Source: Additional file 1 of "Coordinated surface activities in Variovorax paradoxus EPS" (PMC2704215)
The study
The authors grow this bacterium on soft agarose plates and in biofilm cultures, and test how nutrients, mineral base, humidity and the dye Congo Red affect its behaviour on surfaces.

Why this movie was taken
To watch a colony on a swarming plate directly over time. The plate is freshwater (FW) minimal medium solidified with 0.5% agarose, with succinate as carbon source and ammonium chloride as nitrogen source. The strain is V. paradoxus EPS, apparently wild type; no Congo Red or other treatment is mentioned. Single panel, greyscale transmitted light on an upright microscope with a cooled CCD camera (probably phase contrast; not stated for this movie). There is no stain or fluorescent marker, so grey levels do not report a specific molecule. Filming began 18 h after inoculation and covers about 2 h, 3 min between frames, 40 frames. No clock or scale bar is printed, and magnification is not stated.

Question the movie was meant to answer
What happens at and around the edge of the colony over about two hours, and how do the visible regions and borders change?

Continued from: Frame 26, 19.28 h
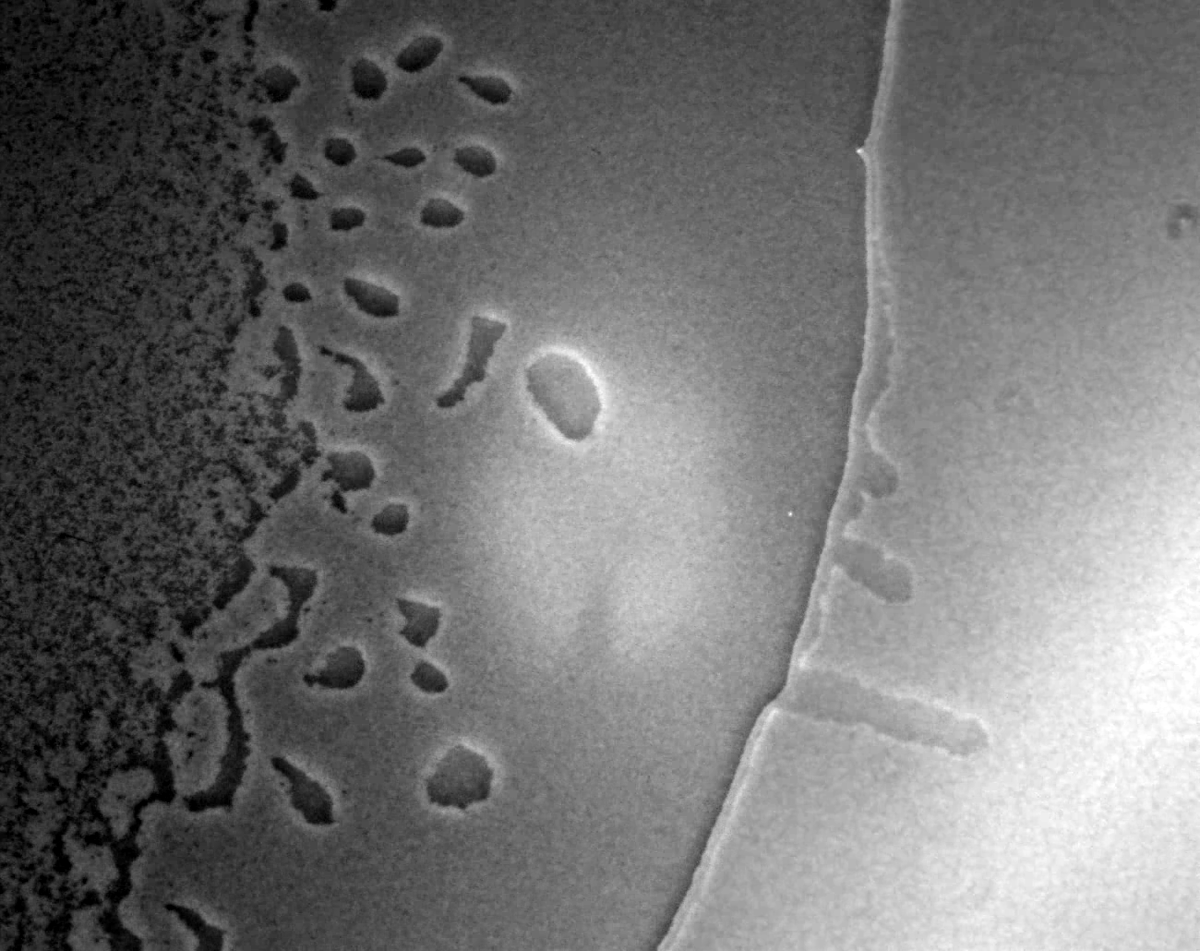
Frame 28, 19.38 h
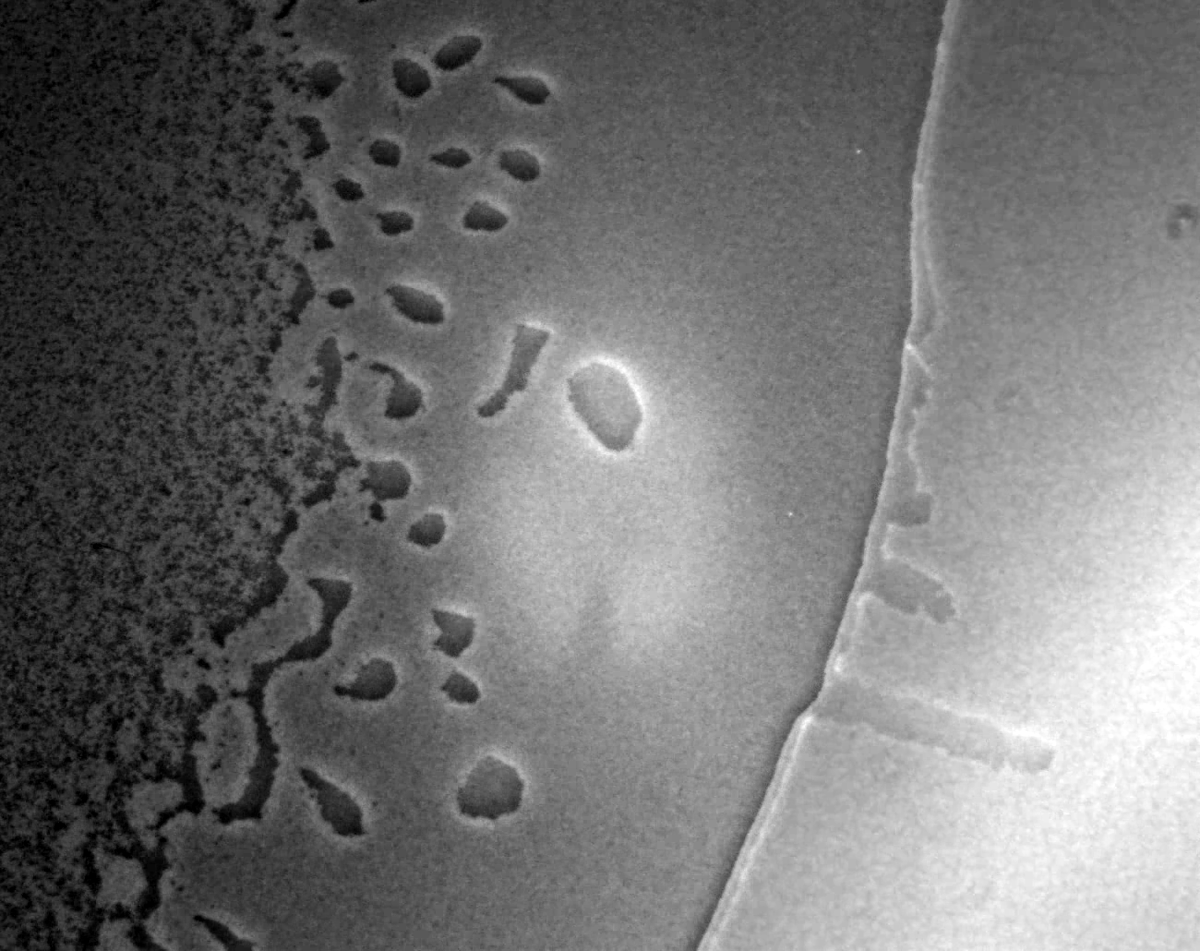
The colony's film holds both of its fast sites. Beyond the fringe the rim gains about a fifth more ground than the clusters behind it on average, and over 40% more than the leading one. The long finger's tip still advances well over half as much again as its base, so easier wetting persists there. The sharp kink softens: the bright speck that held it stays put as the rim moves on and now lies inside the film, which supports brief pinning at a particle on the gel.

The lobe's narrow neck fills and its end flattens, so its rounding was short-lived, while the fringe above is almost absorbed. The shorter tongue keeps pace, its tip becoming ragged.

Behind, a comma-shaped cluster sheds the inner end of its tail; the fragment lags while the body is carried outward. Break-up at a thin strand supports cohesive cell masses being stretched by flow. On the fringe side speed falls from the deeper specks, which move about as fast as the rim, through the inner clusters to the leading one, so the cell zone is probably closing on its outliers.

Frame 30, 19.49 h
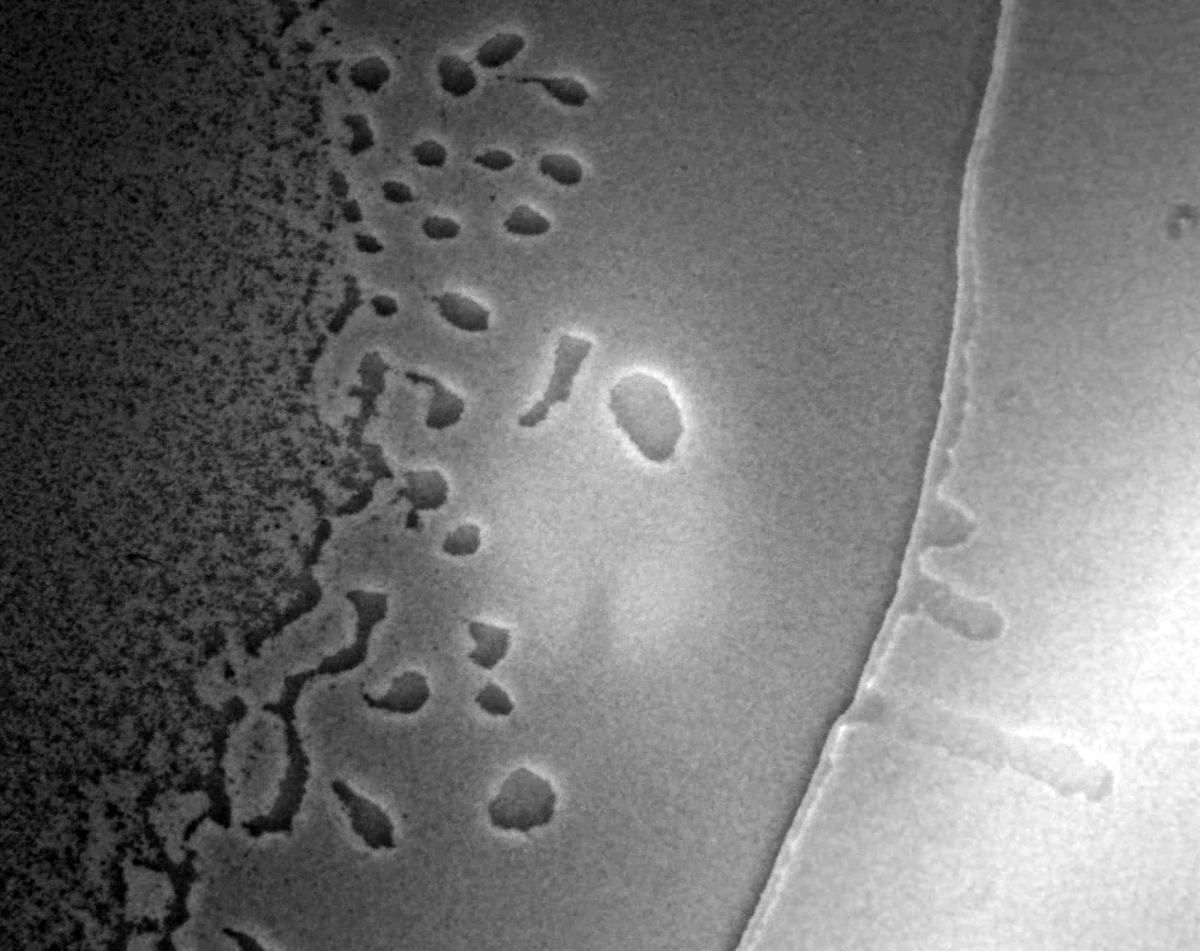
The colony keeps expanding, and its cell zone is closing on the outlying clusters. On the fringe side, the innermost clusters and the speckled border gain about a tenth more ground than the outer ones, while specks farther in move about a third faster than those clusters, slightly faster even than the film's rim. Supply from inside thus probably outpaces transport ahead, and the clusters lag between two faster zones. Meanwhile one leading cluster draws its tail into a fine thread, the hooked cluster's tail lengthens, and the ribbon bordering the cells thins at its bend. Cohesive masses pulled unevenly would do this, but my earlier "stretched by flow" is too simple, since spacing there is shrinking; tails probably drag or stay tethered locally. The shed fragment is no longer distinct and seems to have joined the neighbouring strand.

At the front, the kink disappears and the fringe thins to a narrow border on the rim, consistent with release from brief pinning. The shorter tongue extends slightly and its ragged tip rounds, as surface tension would produce, while the long finger still advances about twice as fast as its base, with no clusters inside.

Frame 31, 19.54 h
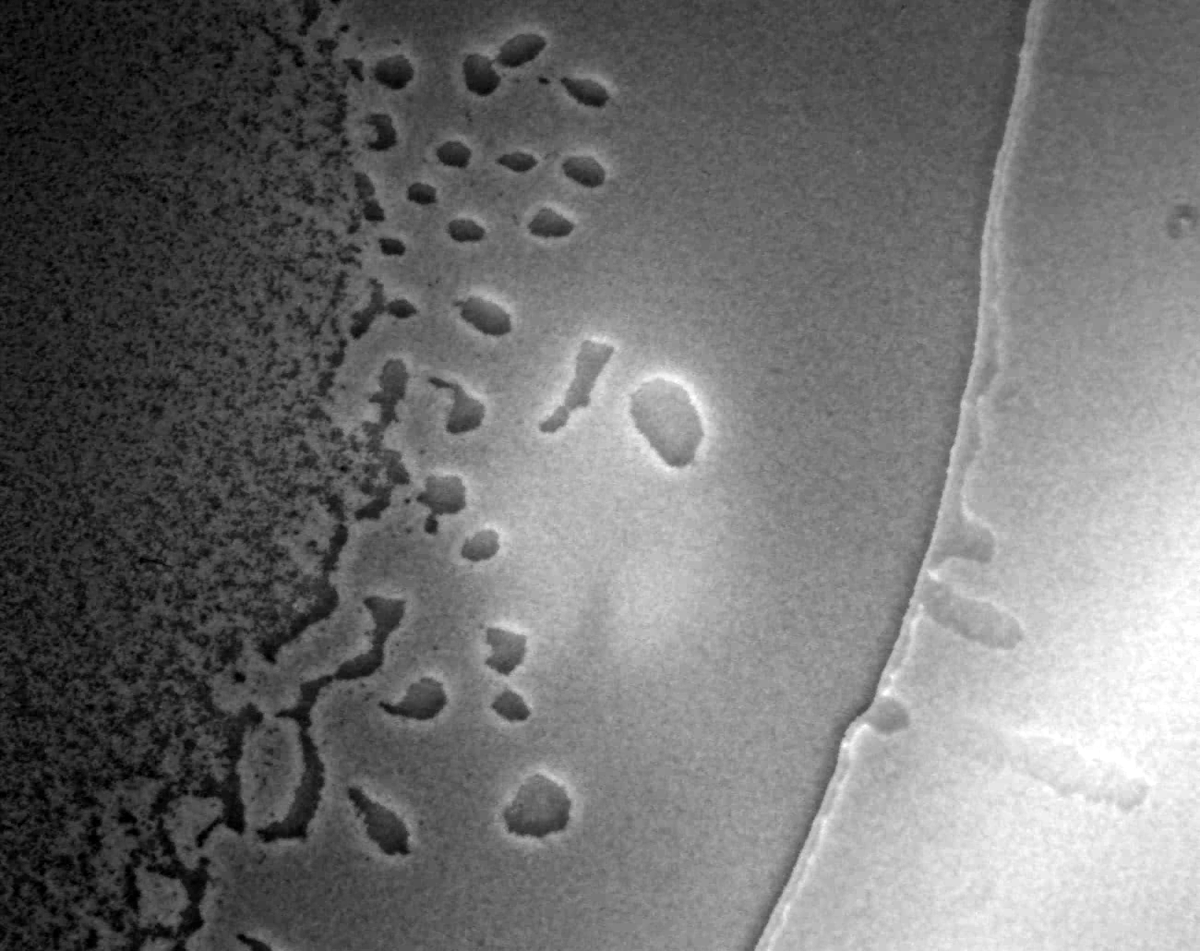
The colony's film breaks apart in its long finger. The neck beyond the base disappears, leaving a compact, rounded patch at the rim and a fainter, separate stretch ahead. Liquid probably drained from a thinning neck until surface tension pinched it, with the inner part drawing back into a droplet. Yet the outer tip still gains about twice the ground of the rim at its base. My earlier picture of a self-feeding finger therefore looks too simple: either a wet layer too thin to see still connects it, or the tip spreads briefly on fluid it already holds. The shorter tongue stays plump, while the lobe beside it merges into the thickened fringe.

A similar break occurs among the clusters: the leading cluster's thread snaps, leaving a small dot behind its shortened body. One inner cluster now touches the speckled border, supporting the cell zone closing on its outliers. The rest travel outward with little change in form.

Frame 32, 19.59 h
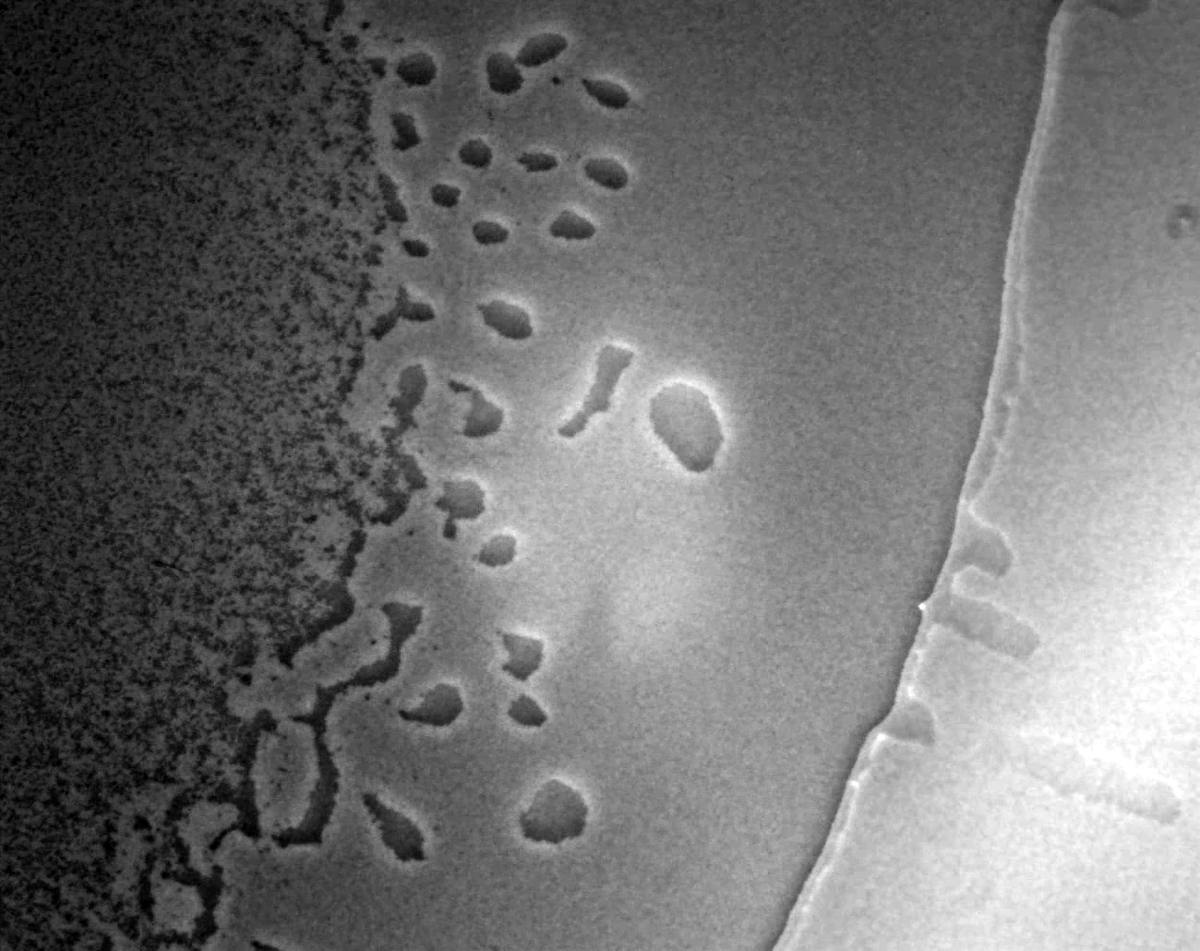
The colony's film keeps spreading, but its severed finger has not been reconnected. The outer remnant's tip still gains over half as much ground again as the rim, while its faint inner end appears to move outward too, so this patch is probably sliding or draining forward on liquid it already holds. The rounded patch at the rim grows slightly outward, suggesting that the margin feeds it as a new lobe rather than it simply drawing back. The shorter tongue and the lobe beside it only keep pace.

Near the tongue's base, the rim lags into a small cusp at a bright speck, which fits brief local pinning of the contact line. Farther along, a new patch of wetted gel enters view ahead of the rim.

The clusters travel outward with little change, but the dot shed from the leading cluster moves only about half as far as its neighbours. Bulk flow alone would not separate them, so this probably reflects drag against the gel.

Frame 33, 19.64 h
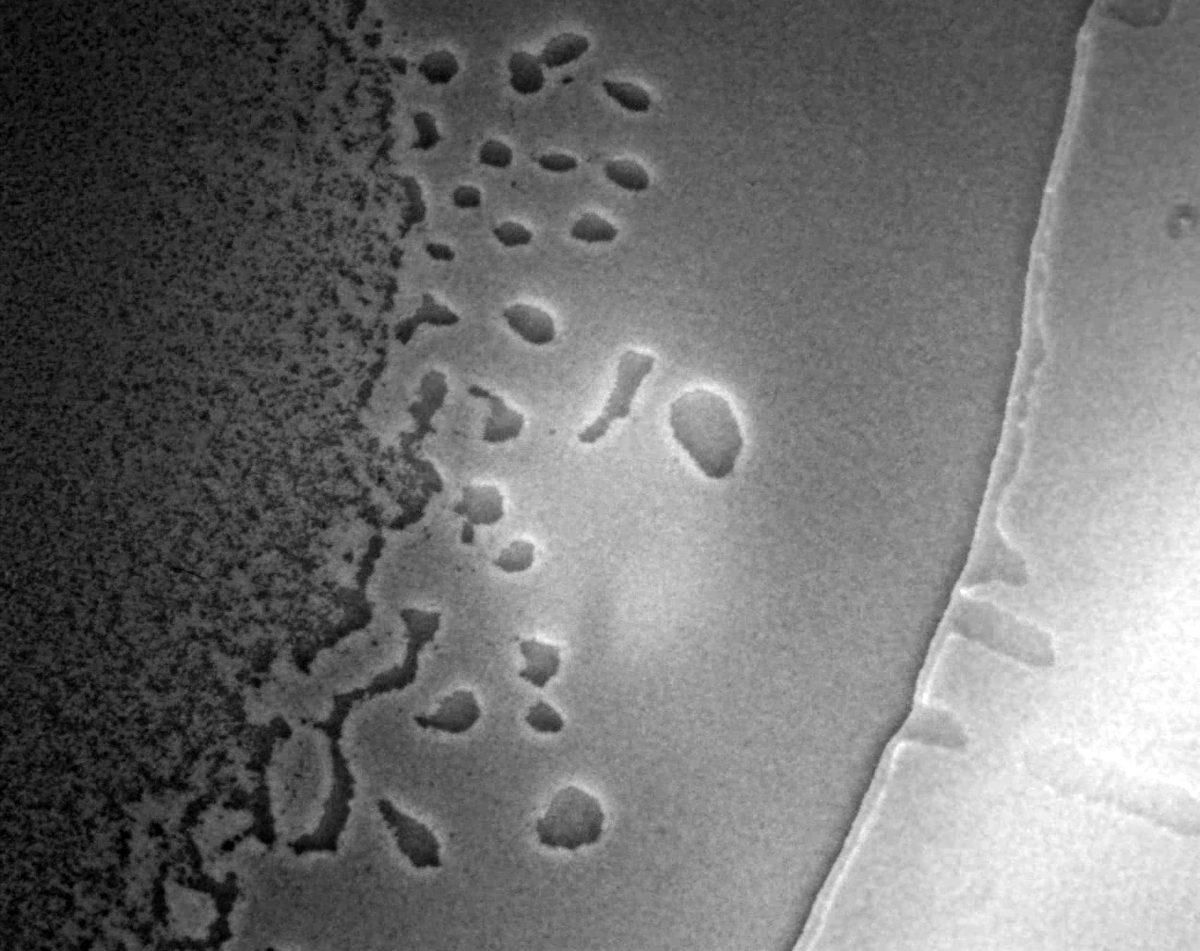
The colony's film now starts a new finger where the old one broke. The rounded patch left at the rim sharpens into a wedge whose tip gains nearly twice as much ground as its base, so the margin is probably feeding it along gel already wetted by the severed finger. This weakens my reading of the patch as a droplet drawing back. The outer remnant slides on until its tip leaves view, still unconnected. The shorter tongue is slowly absorbed as the rim catches up at the cusp where it had lagged, consistent with a brief pin letting go. The lobe beside it tapers to a point.

On the fringe side, the rim gains about a third more ground than the clusters and closes on the newly seen patch.

Behind, the shed dot lags until a neighbouring cluster almost reaches it, and another cluster's stalk trails its body by a thinning link, both fitting drag on small or trailing parts. The remaining clusters and the speckled border travel outward nearly unchanged.

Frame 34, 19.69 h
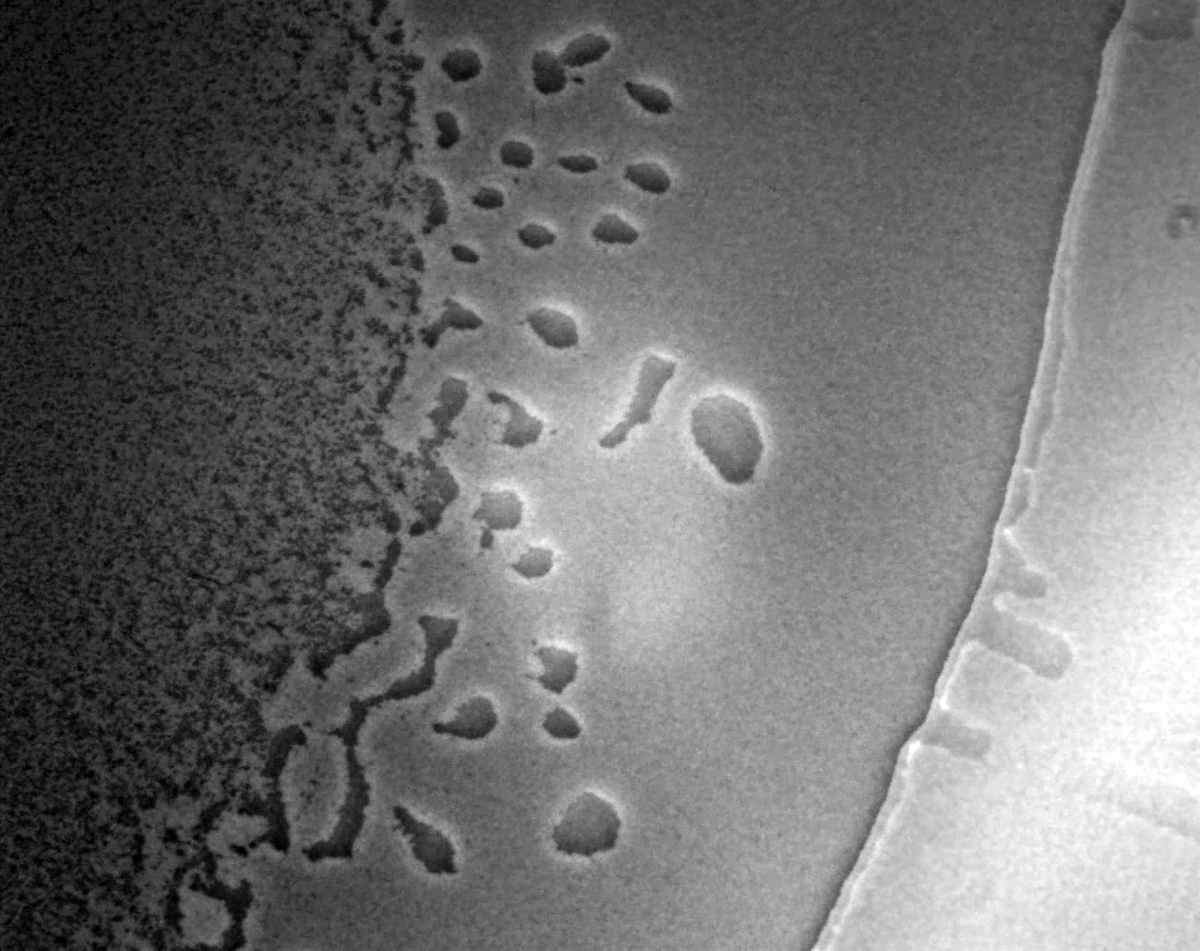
The dense cell border behind the colony's film is now breaking up. A dark mass at its bend loses its link to the ribbon next to it, and the longer branched ribbon narrows at its junction. This supports clusters originating by pinching off, probably as cohesive cell masses are carried outward unequally. The clusters and the border otherwise travel outward nearly intact, so their transport continues. The dot shed earlier by the leading cluster still creeps outward at about half its neighbours' pace, and the paired clusters are closing on it from behind. A different small dot does not move at all while the hooked cluster approaches it, so it is probably stuck to the gel. Both fit stronger drag on small bodies.

At the front, the replacement finger becomes a blunt block, and its tip now gains only slightly more ground than the rim. My suggestion that the old wetted track favours fast regrowth therefore loses support. The neighbouring tongue's end rounds and barely keeps pace with the rim, as surface tension would produce. The lobe beside it narrows at its neck again, and the fringe keeps being absorbed.

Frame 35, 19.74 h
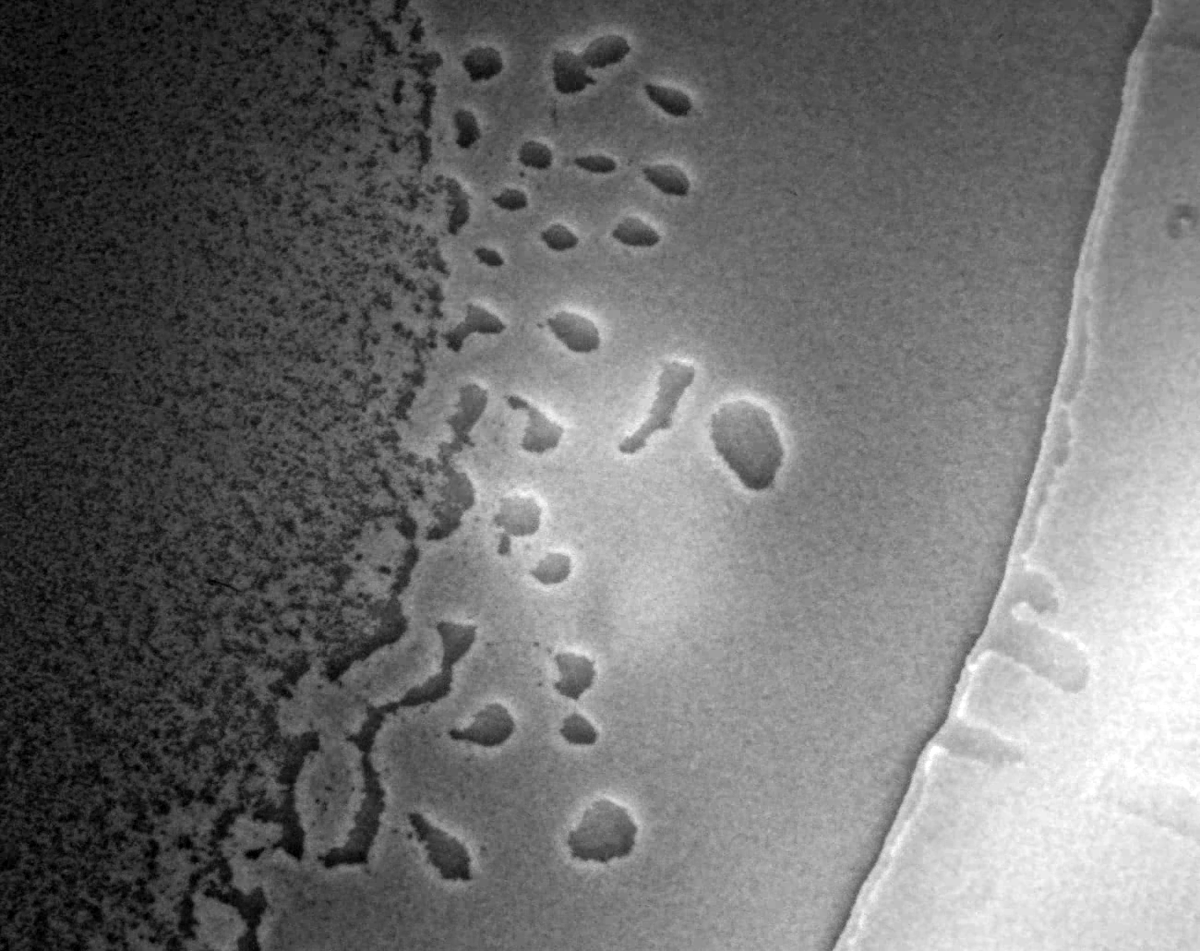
The colony's film again spreads fastest along the replacement finger. Its blunt end becomes a tapered point that gains nearly twice as much ground as the rim at its base, so my reading that fast regrowth had ended was premature; growth along this old track comes in bursts, probably as its tip catches and releases. The shorter tongue only keeps pace, and the lobe beside it rounds above a narrow neck, again as surface tension would produce. On the fringe side the rim still outruns the clusters by about a third.

Behind, the hooked cluster runs onto the stationary dot, which is no longer distinct. One of the paired clusters meets the slow dot shed by the leading cluster and now carries it as a small nub, so material passes from one cluster to another. A different speck stays put as the cluster beside it moves on. Small bits thus probably stick to the gel or creep along it, while larger masses are carried over them, leaving some and collecting others.

The cell border also opens further: the gap widens between the two limbs around its oval pocket, consistent with continued uneven outward transport.

